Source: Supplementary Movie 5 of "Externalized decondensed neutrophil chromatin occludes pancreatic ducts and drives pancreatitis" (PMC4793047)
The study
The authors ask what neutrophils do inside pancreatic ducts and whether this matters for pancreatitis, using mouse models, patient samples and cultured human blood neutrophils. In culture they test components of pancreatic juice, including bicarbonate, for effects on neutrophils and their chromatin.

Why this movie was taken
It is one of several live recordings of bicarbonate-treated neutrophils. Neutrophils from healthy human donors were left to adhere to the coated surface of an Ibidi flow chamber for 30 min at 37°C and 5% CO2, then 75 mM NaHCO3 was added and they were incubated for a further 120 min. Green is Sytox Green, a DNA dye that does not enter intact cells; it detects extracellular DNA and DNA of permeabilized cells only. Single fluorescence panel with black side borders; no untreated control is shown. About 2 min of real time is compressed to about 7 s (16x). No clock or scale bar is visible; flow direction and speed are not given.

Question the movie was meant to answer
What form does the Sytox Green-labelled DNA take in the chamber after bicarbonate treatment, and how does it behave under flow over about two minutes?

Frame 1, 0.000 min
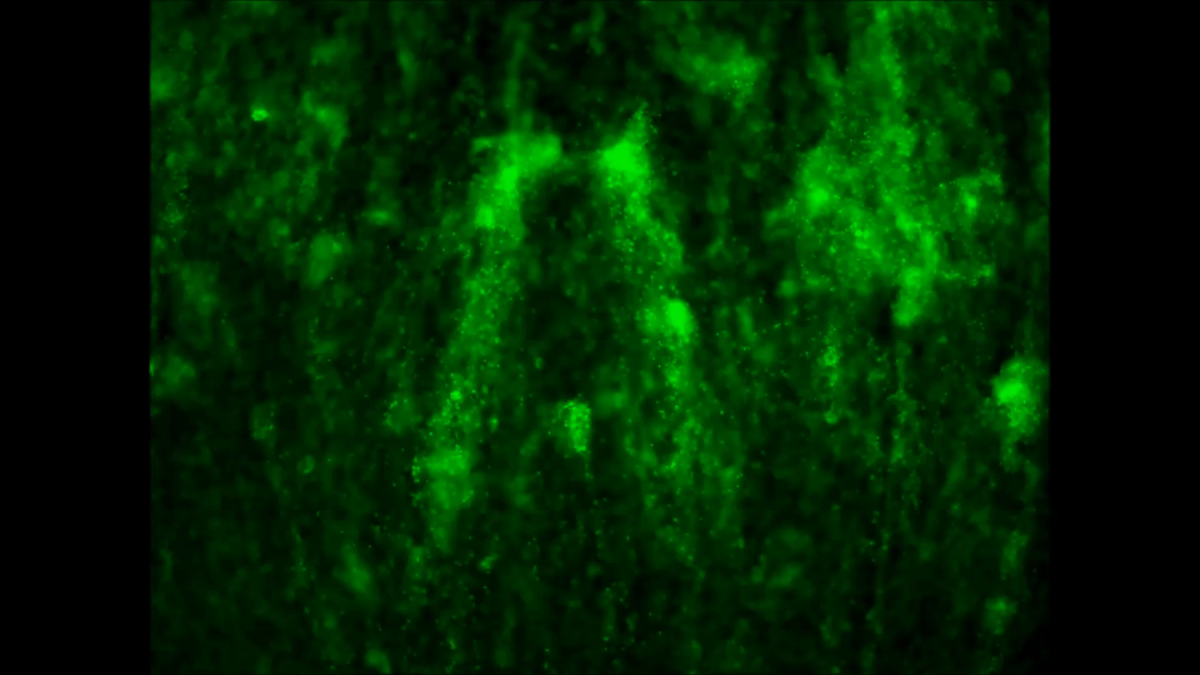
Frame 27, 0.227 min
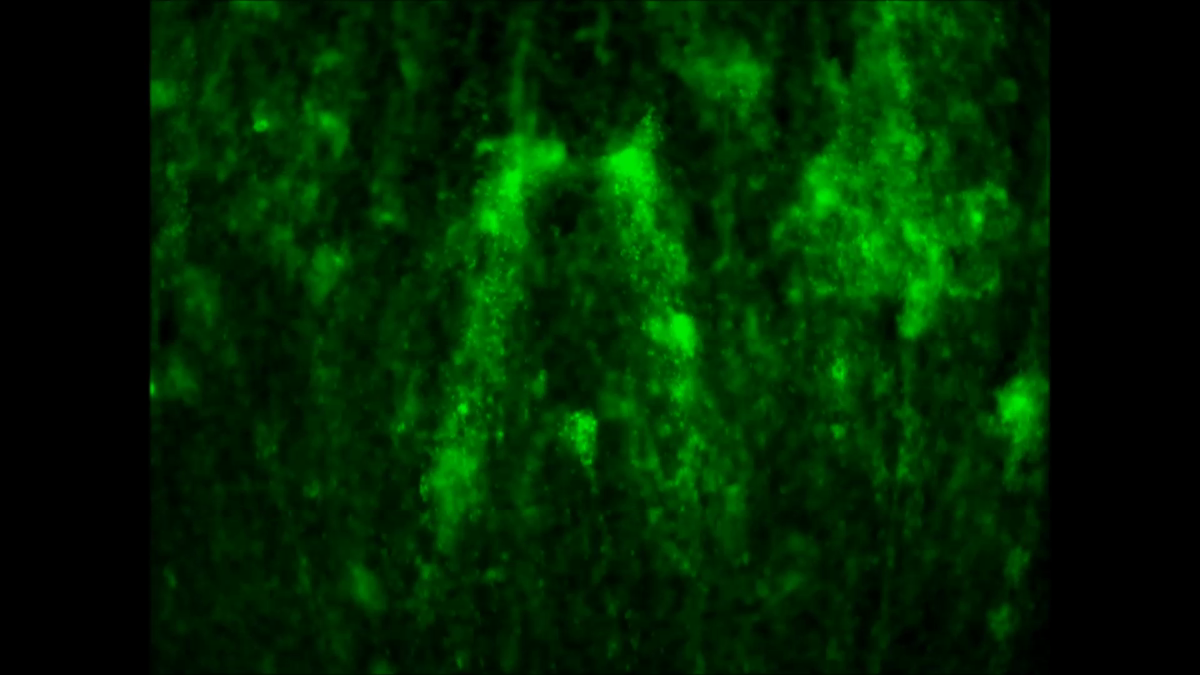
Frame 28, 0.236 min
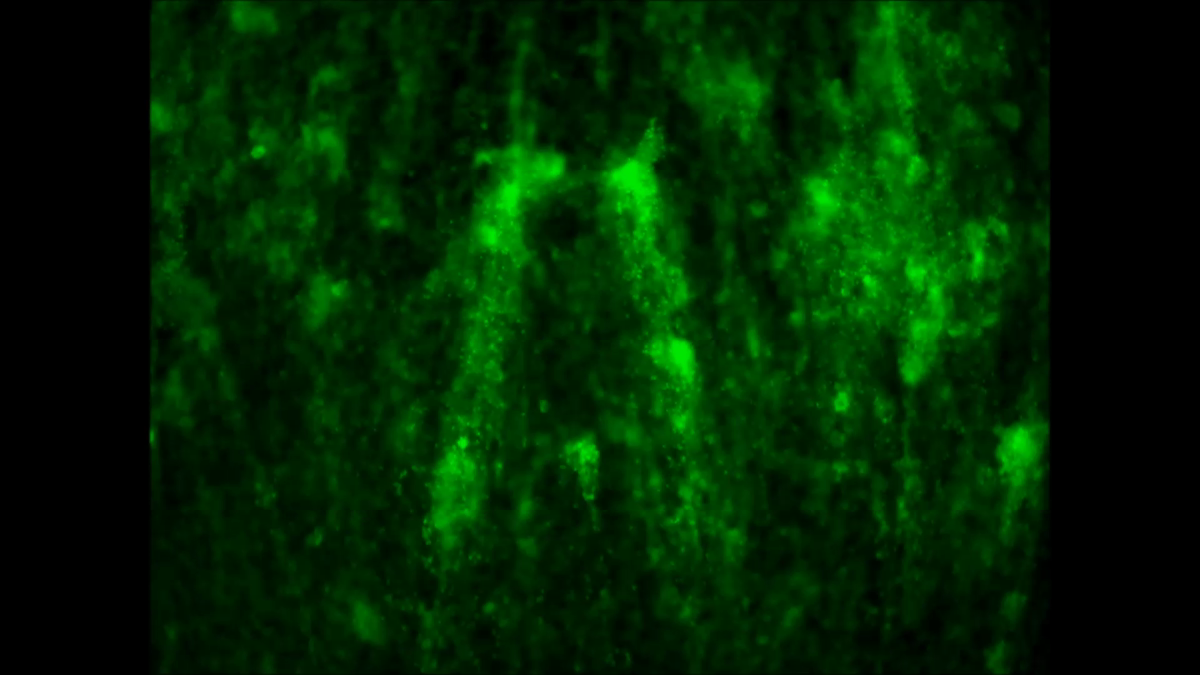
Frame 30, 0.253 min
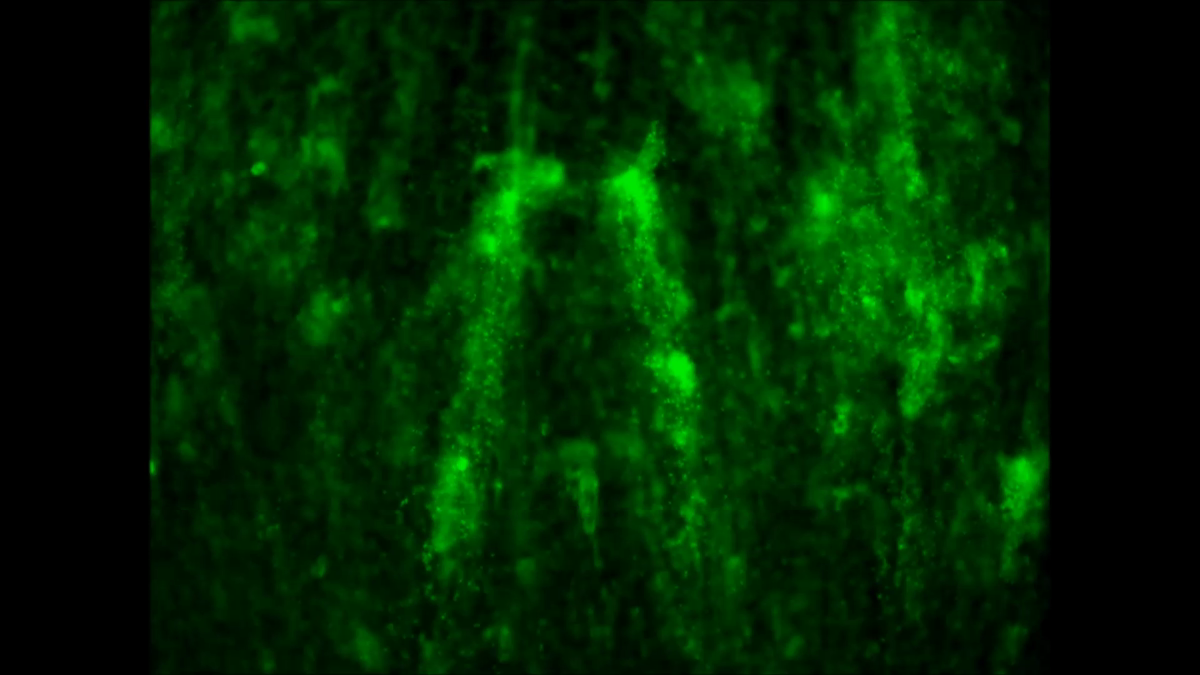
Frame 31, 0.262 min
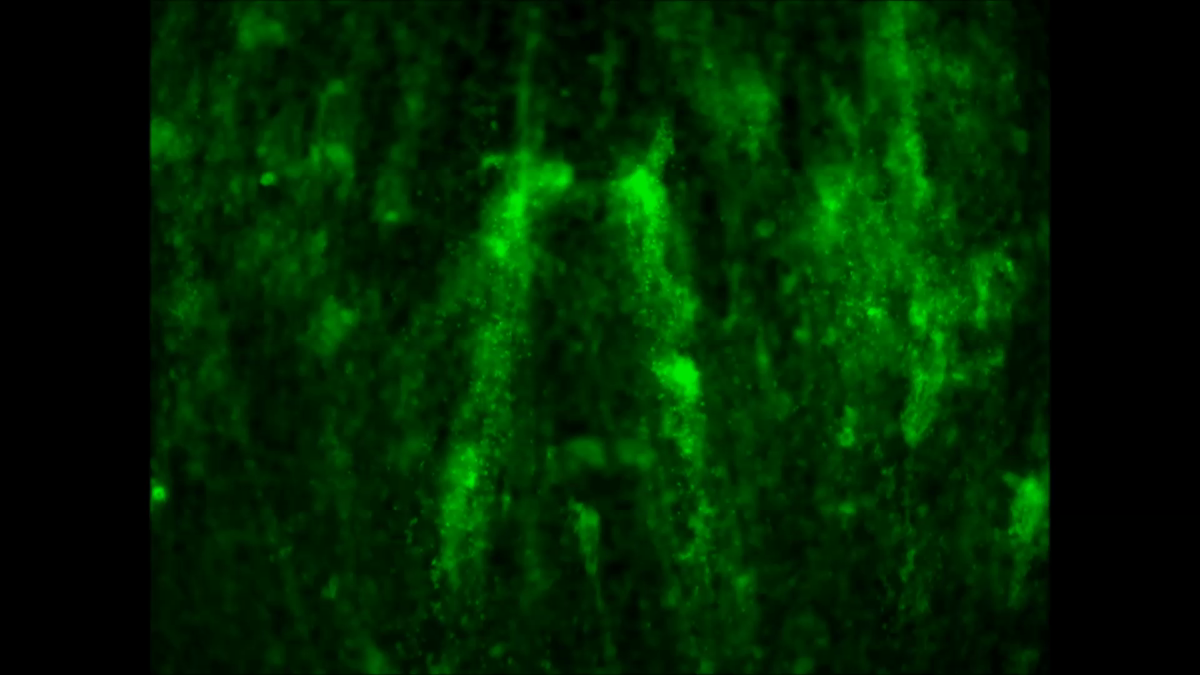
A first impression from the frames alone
Extracellular DNA stretches in repeated surges, recoils at two speeds and keeps a large residual extension. Seen: three abrupt downstream pulls (about 0.20-0.26, 0.43-0.48 and 1.31-1.33 min) displace the mass's tail two to four times as far as the heads. The tail then retreats quickly and afterwards slowly, yet at the end it is still much farther from the heads than at the start. Established: entangled, crosslinked polymer gels can combine elastic recovery, slow relaxation and plastic creep. Inference: the DNA aggregates behave as a yielding viscoelastic solid, so in a duct they might elongate rather than fragment. The background raises behaviour under flow but describes no mechanical memory. Residual drag could also hold the tail extended.

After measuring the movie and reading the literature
DNA mat stretches and slides back under flow
In one movie, a carpet of DNA released by neutrophils is jerked downstream three times and, after the last jerk, all 11 tracked points slide back on nearly the same fast-then-slow time course, but flow was never recorded and was still running late in the movie, so whether the DNA itself keeps a memory of being stretched is untested.

What the claim needs, a flow record and a complete stop, does not exist in this movie, so the material law is untested. No second flow movie is available either.

After two hours in bicarbonate, human neutrophils leave extracellular DNA anchored in a flow chamber. The first reader saw it pulled downstream three times, recoil at two speeds and keep a large extension, and proposed a yielding viscoelastic solid.

All three pulls are real: frames 26-31, 50-53 and 151-153, with the ragged mass's tail moving 4.9, 2.9 and 2.85 times as far as the band heads. The tail ends about 92 px farther from the heads than it began. Clear two-speed recoil follows only pull 3. After pull 2 the tail keeps extending for about 30 s.

The movement is not special to the tail. After pull 3, 11 of 11 landmarks in about six structures share a fast time constant of 2.4-2.8 s. One connected mat or one decaying flow could set that clock. This sharing is not universal: constants differ between landmarks in release 1 (2.15-3.13 s) and in the creep after pull 2 (about 8 or 12 s), and tail-head curves show hysteresis. These count in favour of some real viscoelasticity.

The residual extension is not evidence of memory. One fragment still travels downstream at frames 200-216, so the DNA was never shown unloaded. Retreat was unfinished at the end and already under way at the start. After surge 3, 11 of 11 landmarks ended upstream of their pre-surge position, which suggests falling flow and speaks against accumulating creep.

After pull 1 the tail sat 54 px farther downstream at near-equal head position, and seven of eight other non-head landmarks also shifted downstream. The comparison pairs a mid-surge frame with a still-relaxing one, so permanence is unproven. In the same seconds the mass opens into a rope and one wedge tears from a bridge, dangles, and is gone after pull 2. These aggregates can therefore shed pieces, not only elongate.

The paper says attached tangles slightly move in the flow and capture threads; the figures viewed show nothing under flow. The nearest paper opened shows creep, failure and recoil on stopping flow in bacterial streamers; neutrophil DNA is known to slow channel flow. What is left is one movie's description of ordinary soft-gel behaviour in neutrophil DNA. Measured flow steps with full stops would settle it.

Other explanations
(a) Viscoelastic solid with elastic recoil, slow relaxation and plastic creep as the main cause (first reader): about 35%. For: two-rate release; hysteresis; different creep constants after pull 2; step after pull 1. Against: flow present late; 11 of 11 landmarks end upstream of their pre-surge-3 position, opposite to accumulating plastic strain unless base flow fell.
(b) Residual drag holds the tail out: very likely a large contributor (part of the committed reading); supported by one fragment at f200-216 and unfinished retreat. Its size is untested.
(c) Unfolding, detachment or re-anchoring, not material yield, for the pull 1 step: about 60% for that step. For: one wedge tears off in the same seconds and the compact mass opens into a rope. Against: resolution cannot separate unfolding from yield, and the step may be incomplete relaxation.
(d) Stage drift, focus or edit artefact: under 5% as the main cause. Displacement varies up to fivefold between landmarks, no duplicate frames, steady intensity. Sharpness falls at the pulls, so blur or axial movement is likely, and a small common stage shift is not excluded.

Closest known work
Nearest opened: PMC4997318 (passages): bacterial streamers in creeping flow show deformation phases with different time constants, creep, local necking failure, and recoil when flow stops. Same kinds of behaviour, with controlled flow and a real stop; different material.
PMC4538384 (passages): flocs caught in flow show large recoverable strains, become streamers, then respond viscously. Same clump-to-rope change; bacterial.
PMC9800590 (passages): neutrophil DNA networks in Ibidi channels slow flow in a shear-dependent way and DNA stretching and cross-linking are discussed. Same material and chamber type; passages read show no stretch-recoil tracking.
PMC8466545 (not opened; abstract opening only): review of occlusion by aggregated NETs.
Nine searches showed no tracking of creep and recoil in neutrophil DNA aggregates; they cover open titles and abstracts only. What is left as new: a description, in one movie, of such behaviour in neutrophil DNA, without a material law.

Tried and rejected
Free-speck velocimetry as a flow gauge: linking gave about as many, or more, upstream as downstream chains in several windows, so no flow trace is claimed; only one fragment, followed individually, is used. Whole-pixel forward tracking lost the slow recovery (heads 193-201 px at f230 against 183 sub-pixel) and was discarded in favour of sub-pixel tracks checked by direct matching. Its tip at f50 was 368-384 px by window size against 378, so the 54 px step carries roughly 10 px uncertainty. Landmarks 'top axis', 'UL clump' and 'bridge' mis-tracked in pull 1 and were not used; left-band tail, upper axis and small bead have their weakest matches (0.79-0.81) at a pull. The idea that aggregates elongate rather than fragment is contradicted by one torn wedge. An earlier draft called the pull 1 step irreversible and the time course fully shared; both were narrowed.

